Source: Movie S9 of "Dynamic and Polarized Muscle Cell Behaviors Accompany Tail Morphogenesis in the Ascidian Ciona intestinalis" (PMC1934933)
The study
The authors film fluorescently labelled muscle cells in living Ciona embryos from gastrula to late tailbud stages, in wild type embryos and in embryos with perturbed muscle development, to learn how individual cells behave while the tail forms.

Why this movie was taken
It is part of the high-speed spinning disc confocal imaging of muscle cell surfaces. The embryo is wild type, electroporated with Tbx6b>PH-YFP, in which a muscle enhancer drives a PLC-delta pleckstrin homology domain fused to YFP (shown green). It labels the plasma membrane, and the authors use it as a readout of F-actin at the cell surface. Electroporated DNA can be inherited mosaically, so brightness may differ between cells. Single panel. The printed clock runs from 0 to 600.8 s over 26 frames, about 24 s apart if evenly spaced; a few frames may be repeats. The printed label reads Z = 43.00. No scale bar is visible; the exact stage and the orientation of the embryo are not stated for this file.

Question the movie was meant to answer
What do the borders and surfaces of muscle cells look like over time, and do they change?

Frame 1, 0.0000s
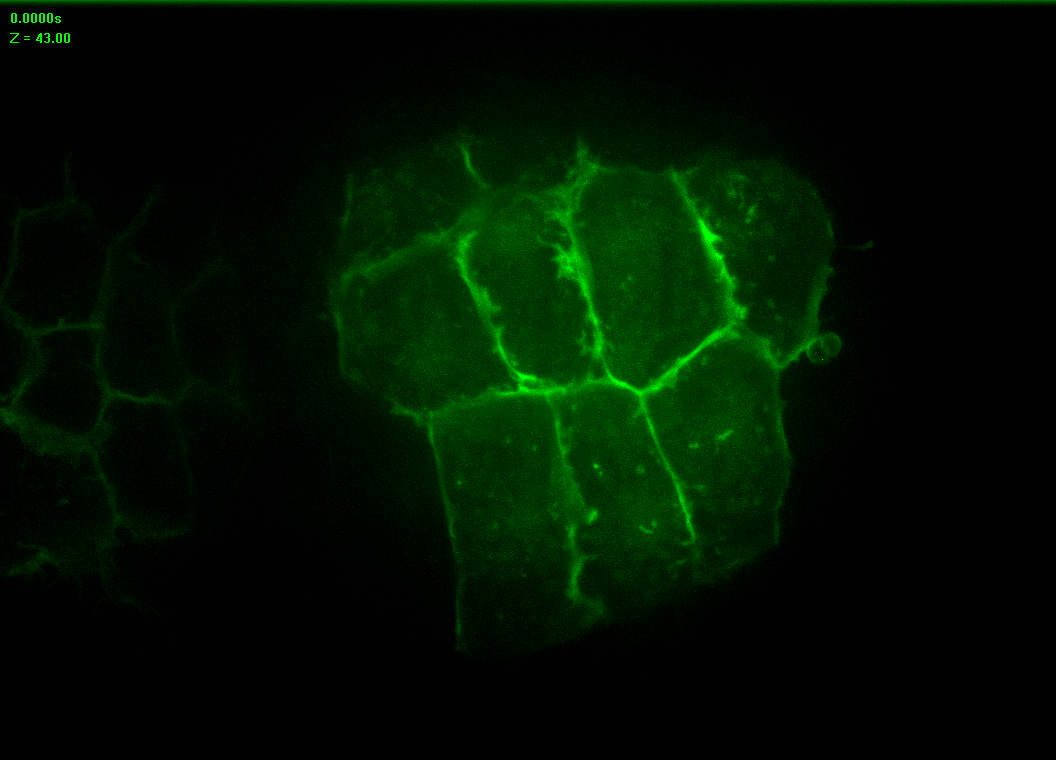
Ciona's tail muscle comes from a small, fixed set of mononucleate cells, 18 on each flank (PMC8688927). These cells must stay attached to one another while they change shape and rearrange to build the elongating tail, later becoming its contractile bands. The Tbx6b enhancer drives the PH-YFP probe chiefly in this lineage. The PLC-delta PH domain binds the membrane lipid PI(4,5)P2, which also regulates many actin-binding proteins (PMC7517351); the signal therefore marks membrane directly and cortical F-actin only by inference. The movie asks whether cell borders are quiet seams or active, protrusive surfaces.

At this moment the muscle cells form a cohesive sheet, with large polygonal cells mainly in two tiers meeting along a nearly continuous junction. That junction is mostly smooth, whereas several borders between neighbours within one tier bear ragged tufts and short spikes, suggesting local membrane protrusion or ruffling over the adjacent cell. Because both neighbours carry the label, I cannot yet say which one extends them. Short streaks and dots within the outlines may be endocytic vesicles or folds of surface membrane. A second, fainter group has smaller outlines and ragged borders of its own. In a companion wild-type film made with another driver, a similarly placed group of small cells ends up in the trunk as the muscle moves into the tail, so these are probably trunk mesenchyme precursors, though muscle of the other flank is possible. Whether the tufts move, the coming frames must show.

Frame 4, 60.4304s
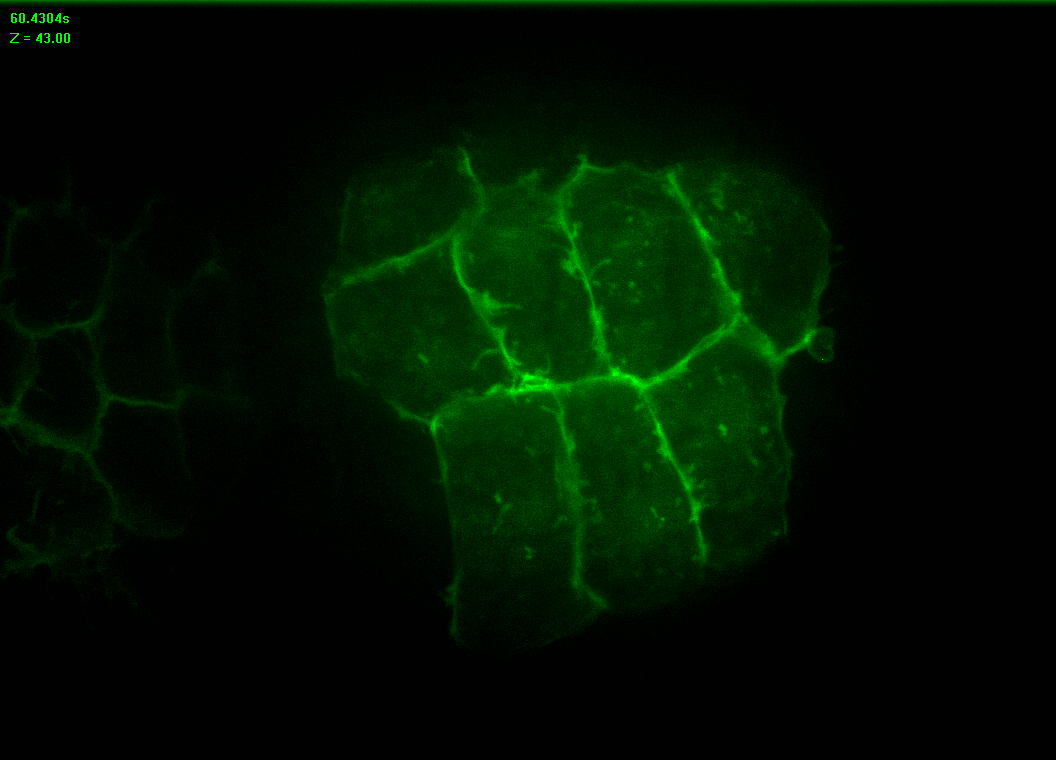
The muscle cells are remodelling their contacts within a minute while keeping the same neighbours, so these borders are active membrane rather than quiet seams. In the upper tier, the large tuft on the central border shrinks while a thin, curved process grows from the opposite side. The next border replaces its serrations with a fan ending in fine points, plus a slender process on its other side. A lower-tier border that began nearly smooth gains a row of spikes, as the far upper border loses much of its ragged edge.

Such rapid exchange fits local actin polymerisation and retraction, with the fans resembling small lamellipodia and the thin processes filopodia; the probe shows membrane, so actin's role is inferred. Processes lie on both sides of some borders, which argues against a strictly one-way bias. The dots and streaks inside the outlines also change pattern, so some may be short-lived surface folds rather than vesicles. A slight focus change could contribute.

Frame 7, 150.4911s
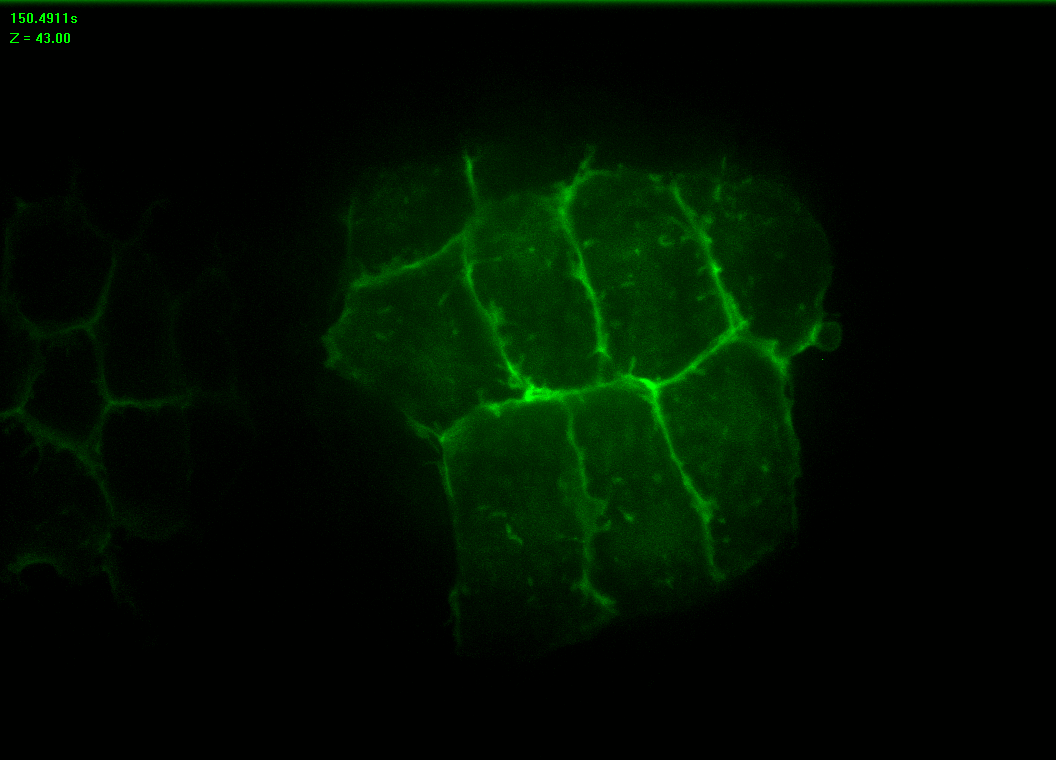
The muscle cells keep turning over their protrusions within an intact sheet: some processes come and go in under a minute, while some border sites stay active longer. Along the second upper-tier border, between the two central cells, the earlier curved process is gone by 90 s. A longer, straight one with a forked tip reaches across the adjacent cell at 120 s, then disappears by 150 s. This fits filopodium-like extension and retraction, though leaving the focal plane is possible. The tuft on the neighbouring border shrinks but persists, and a lower-tier border keeps its broad, thin fan, probably because local actin regulators last longer than any one process.

The junction between tiers is also active, raising short spikes near its vertices by 120 s. Where the central border meets it, the contact opens into two thin limbs around a small gap, still there at 150 s. At the opposite end of the tier from the ragged far border, the end cell facing the fainter group changes its free margin more steadily, from fairly smooth to a ruffled lobe, so protrusion does not require a labelled neighbour in contact. Neighbour relations hold, so this looks like contact exploration or maintenance, with no intercalation yet.

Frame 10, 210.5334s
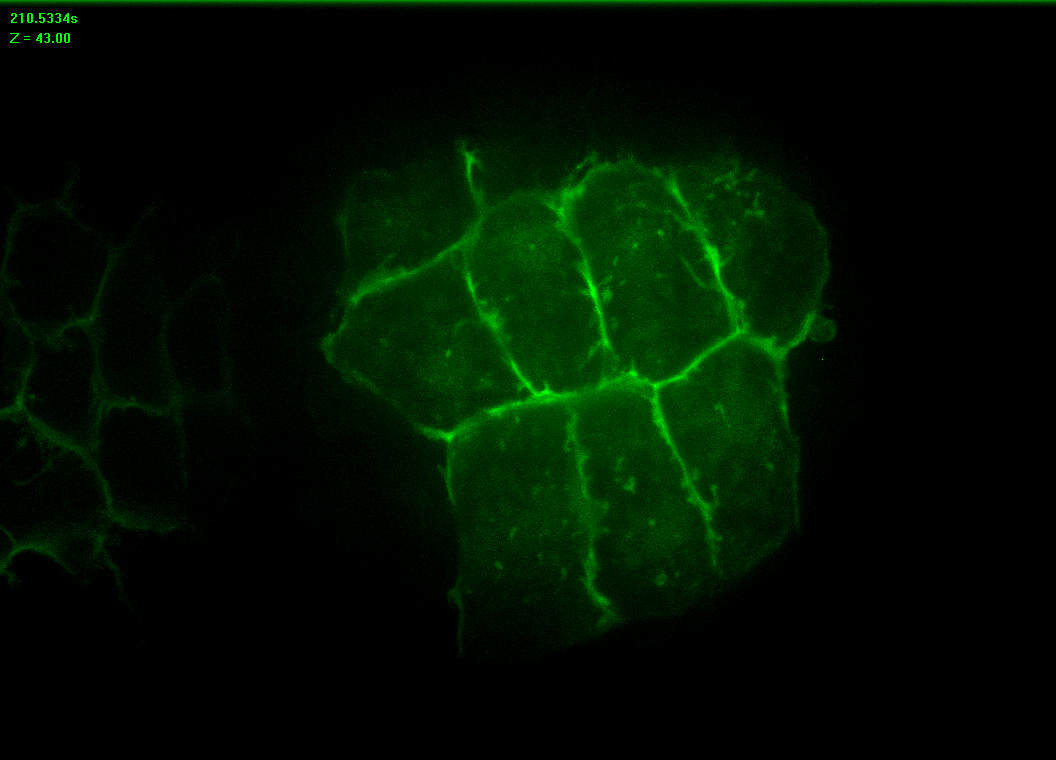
The muscle cells keep reaching across one another's surfaces, with the most vigorous activity now around the upper-tier end cell farther from the fainter group. At 180 s, its border with its neighbour bears short spikes on one side and branched processes on the other. By 210 s, the branches have given way to scattered streaks and dots over the end cell, while longer, slender processes run over the neighbour. This supports two-sided exploration, although the label cannot show which cell owns each process. The scattered streaks are probably remnants of surface protrusions or folds passing through the focal plane, which strengthens that reading over vesicles.

The adjacent upper-tier border sends an oblique process from its lower end by 180 s, which is shorter by 210 s. In contrast, the neighbouring tuft and the broad lower-tier fan persist, so the longer-lived sites hold up, and beside that tuft a thin process starts out over the opposite cell by 210 s. The bright knot on the tier junction thins, perhaps as folded membrane spreads out, yet neighbours stay joined. Some free margins look sharper, so slight focal drift is possible.

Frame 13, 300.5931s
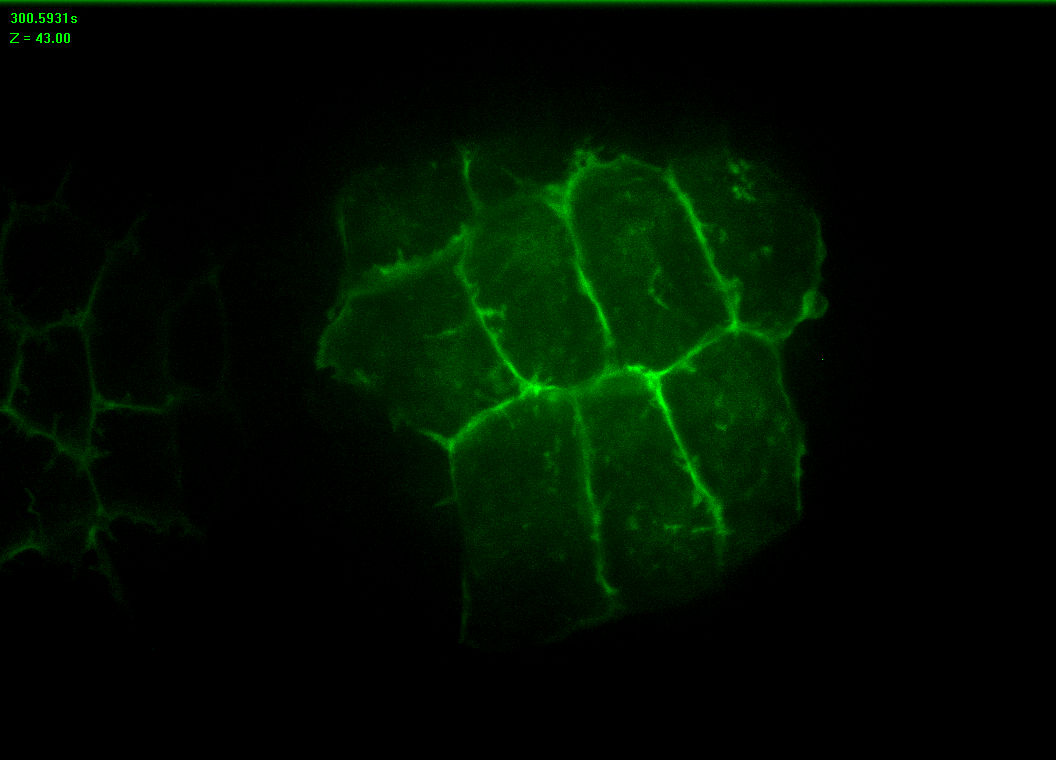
The muscle cells are now moving protrusive activity from one border to another, so a contact can go quiet while its neighbours stay active. By 240 s the end cell's border has lost most of the slender processes that lay over its neighbour, and by 300 s it carries only short spikes, now mostly over the end cell. The next upper-tier border becomes almost smooth, while the following one keeps its tuft and grows a stout process by 300 s. On that border's other side, the slender process first seen at 210 s stays out through 240, 270 and 300 s, so some processes last at least 90 s. The broad lower-tier fan has collapsed to a thin seam by 300 s, so the sites I called longer-lived last minutes but are not fixed. Local actin nucleation probably switches on and off, although tilting of a border could also narrow a fan.

A branched streak, later curved, appears by 270 s in the middle of an upper-tier cell with no visible link to a border, probably a fold or ruffle of the broad cell surface. Spikes also gather at a tier-junction vertex. Neighbours remain unchanged, so this turnover has not produced intercalation.

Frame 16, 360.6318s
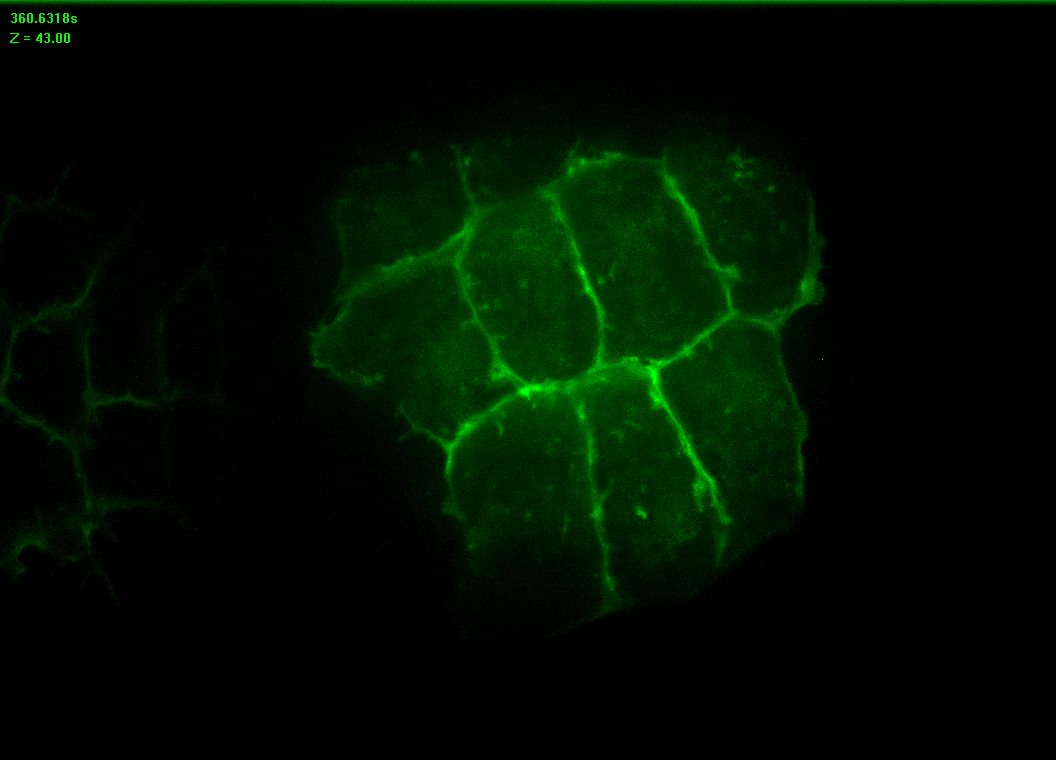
The muscle cells keep shifting their protrusive effort along the same contacts, with most individual shapes altered from one 30 s view to the next. On the upper-tier border that grew a stout process, that process has shrunk to a thin spike by 330 s and the slender process opposite has withdrawn, while oblique spikes reach from the border's lower end over the adjacent cell. By 360 s these have given way to a compact web beside the tier junction, and short spikes line both sides of the border. Actin probably renucleates at new sites along a contact that itself stays put.

The mid-cell streak vanishes by 330 s, favouring a transient surface fold, although it could have left focus. The far upper border is smooth along most of its length but keeps a tuft near the tier junction, while a lower-tier border gains a tuft near its lower end by 360 s. The end cell's free margin spreads a thin ruffled sheet beside a small round, membrane-bounded body. That body has been attached there since 0 s; blebs typically retract in one to two minutes (PMC4632591), so it is probably not an ordinary bleb. In the fainter group, ragged from the start, another border widens into a fan, so this activity is not confined to the muscle sheet. No neighbours have exchanged.

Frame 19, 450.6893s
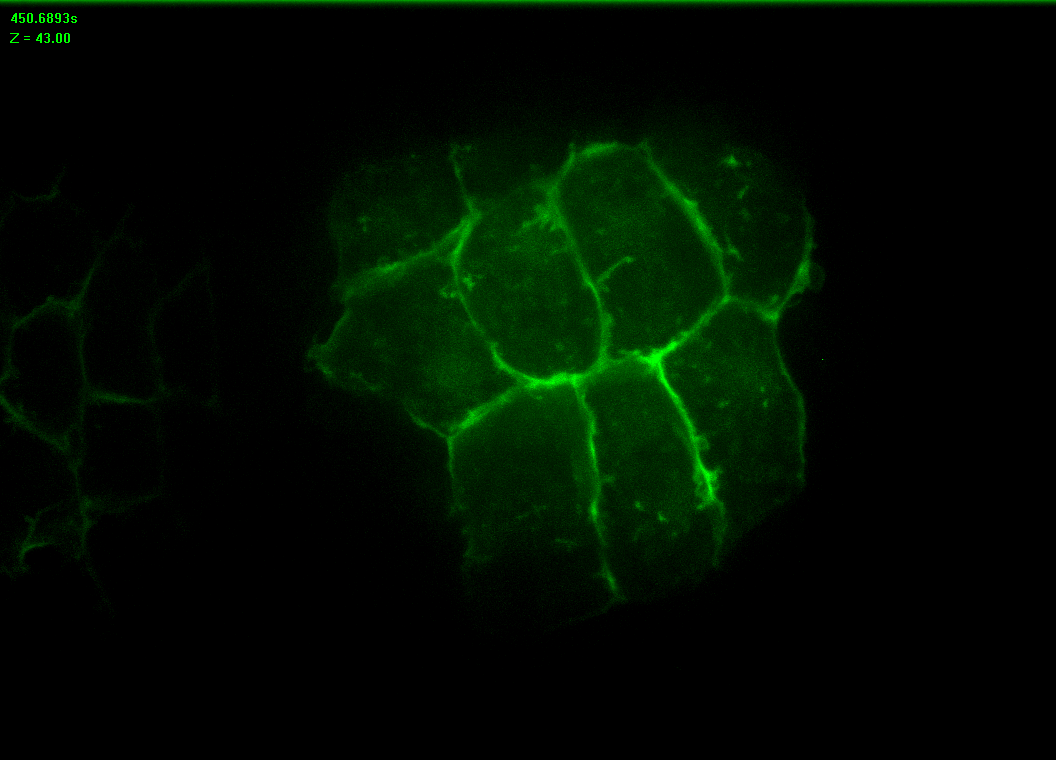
The muscle cells restart protrusion along a contact that had almost gone quiet, and push membrane over both neighbours. The border between the two central upper-tier cells, nearly smooth at 360 s, bears tufts on one side by 390 s. These become a slender process by 420 s and a branched fan by 450 s. Farther down, a small spike on the opposite side gives way to a long process reaching well across the other cell. Individual shapes change within 30 s while the fan's site lasts at least a minute, as expected if local actin regulators outlive the filaments they nucleate.

The next border does the reverse, losing most of its spikes but leaving a small cluster beside it, and its cell takes on a rounder outline. Cortical tension may be rising there, though a focal shift could do the same. The lower-tier tuft persists. The end cell keeps the small round body on its free margin, its rim now about half as bright as at 180 s, which fits membrane leaving the focal plane, loss of material, or bleaching. Neighbours remain unchanged.

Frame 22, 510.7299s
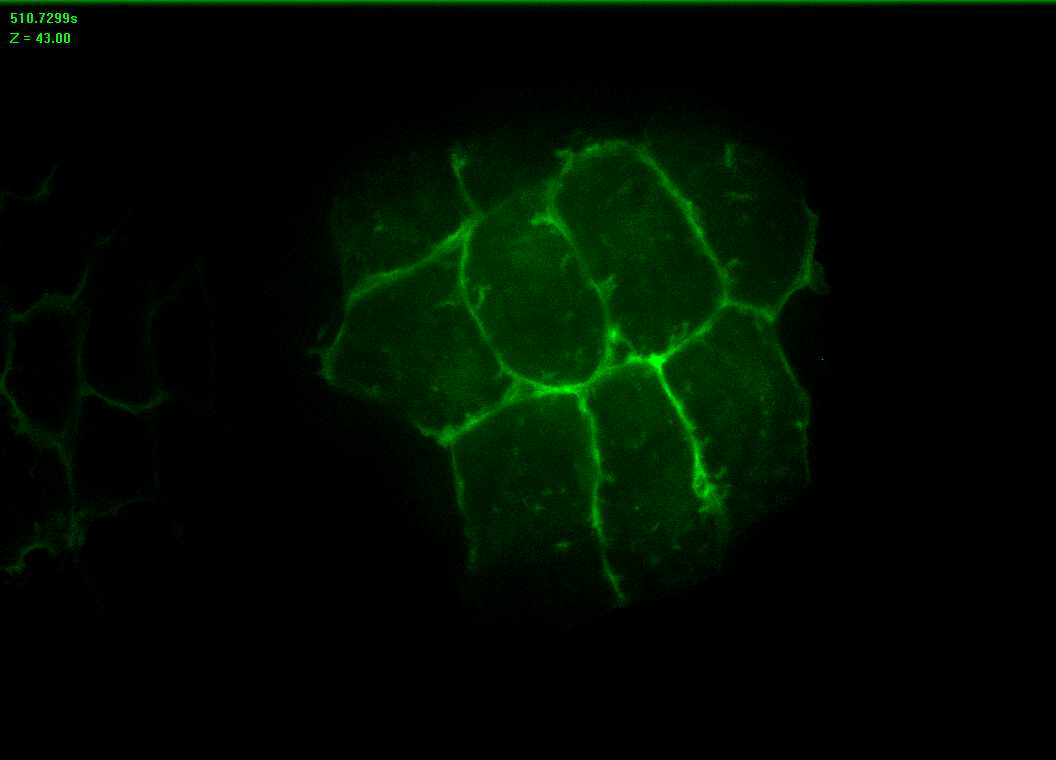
The central upper-tier cells withdraw one long process while building a new web of membrane lower on the same contact. The process shortens to about half by 480 s and to a forked stub by 510 s; this stepwise loss toward its base fits retraction better than drift out of focus. On the opposite side, the branched fan shrinks to a compact hook, so its site has now outlasted the process.

By 480 s, a triangular sheet with a thin strand spans the corner between this border and the tier junction, where the contact had opened into two limbs at 120 to 180 s. At 510 s the strand still links a bright knot to the junction, framing small gaps. A similar web forms at the base of the next border, and a small loop appears along the tier junction. Vertices may favour such bridges because several cell edges meet there, though I cannot tell whether they add adhesion. The lower-tier tuft opens into a spiky ring. At the free margin facing the fainter group, the ruffled lobe has drawn out into a few thin processes. In the fainter group, one straight border bows, perhaps from unequal tension. Neighbours remain unchanged.

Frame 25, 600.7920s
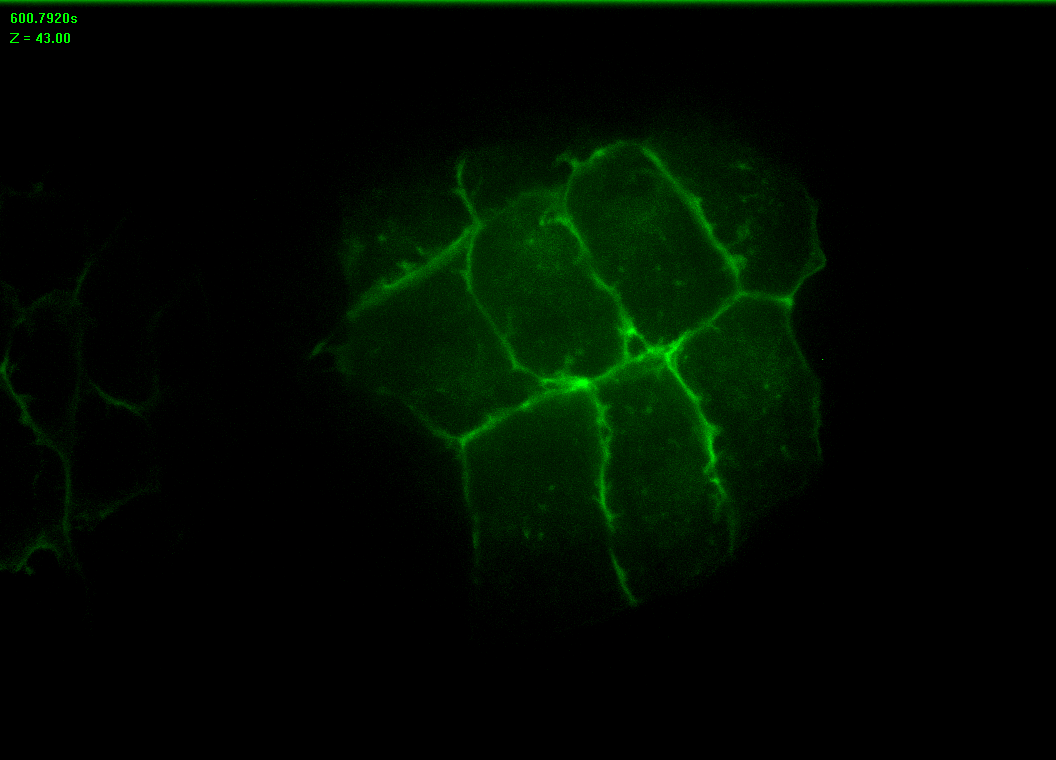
The muscle cells hold their membrane bridge at one tier-junction corner while dismantling most nearby processes. The strand seen at 510 s thickens by 540 s and still frames a small triangular gap at 600 s. At about two minutes old, this bridge outlasts most single processes and may be held by contact at both ends, though adhesion is untested. The stretch of tier junction beneath it has shortened by about a third since 450 s, back to its length at 0 s, so this may be a fluctuation rather than the start of an exchange. The web at the next border's base is less stable: it sprouts fine spikes by 540 s, then compacts into a dense seam.

The central forked stub shrinks to a low bump by 600 s, nearly completing its retraction, while the hook higher up weakens and then re-forms as a small loop. The lower-tier ring opens into spikes and leaves a jagged border. The margin facing the fainter group keeps its thin processes, while the round body on the far end cell, still rimmed at 540 s, has given way to a pointed flap. The cell that had rounded now has a more angular base, so any rise in tension there was temporary.

Over ten minutes the borders remodel continually, yet no neighbours exchange. This activity alone does not produce intercalation on this timescale; whether it prepares for it remains open.

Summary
Ciona tail muscle cells keep a cohesive sheet while their membranes probe over neighbouring cells. PH-YFP reports the PI(4,5)P2-rich membrane; local actin assembly and disassembly probably drive the movement, but actin was not imaged directly. At 0 s, tufts and short spikes already line several borders. By 60 s they have changed shape, and a long forked process comes and goes around 120 s. Activity then shifts between contacts: the central upper-tier border is nearly smooth at 300 and 360 s, then carries a branched fan on one side and a long process on the other at 450 s. That process shortens to a stub by 510 s and is only a low bump at 600 s, while a membrane strand at the tier-junction corner persists for about two minutes. With a view every 30 s, many processes appear in only one or two views, but one stays out for at least 90 s, and active sites last for minutes. Free margins and a fainter group of smaller cells, probably trunk mesenchyme precursors, also protrude. Cells round and become angular again, but all keep their neighbours, so the remodelling is local and produces no intercalation here.

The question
The movie clearly shows that muscle cell borders change: they are continuous contacts edged with spikes, fans, webs and slender processes, many of which change within 30 s. The central upper-tier border shows this best: ragged at 0 s, nearly smooth at 300 s, extending membrane over both neighbours at 450 s and bridged to the tier junction at 600 s. The broad surfaces also change, with a branched streak appearing mid-cell at 270 to 300 s and gone by 330 s. The answer is partial on mechanism: the probe does not show actin directly, labelled neighbours hide which cell owns each process, and one focal plane cannot exclude some movement in depth.

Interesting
1. The stretch of tier junction at the central corner lengthens by about half from 0 to 450 s, then shortens back to its starting length by 600 s as the bridge forms. The same corner had opened into two limbs at 120 to 180 s. This looks more like a fluctuation than an early step toward neighbour exchange, but the movie ends too soon to tell. I am moderately sure of the length change and unsure of its meaning. Longer volumetric imaging, with laser cuts of the bridge, would test it.

2. A round, membrane-bounded body on the free margin beside the end cell starts as two abutting rims, is single by 120 s, dims from about 300 s, is still rimmed at 540 s and is replaced by a pointed flap at 600 s. Blebs typically retract in one to two minutes (PMC4632591), so an adhering cell fragment or a stable lobe that leaves focus is likelier. I am fairly sure of the change and unsure of its identity. Volumetric imaging with a myosin marker, then myosin inhibition, would help.

3. Quiet borders restart protrusion, and active sites outlast most single processes. Local signalling may keep a site primed. I am fairly sure of the pattern, not the cause. Imaging an F-actin probe with a Rac activity sensor in mosaic embryos would test this and reveal which cell protrudes.

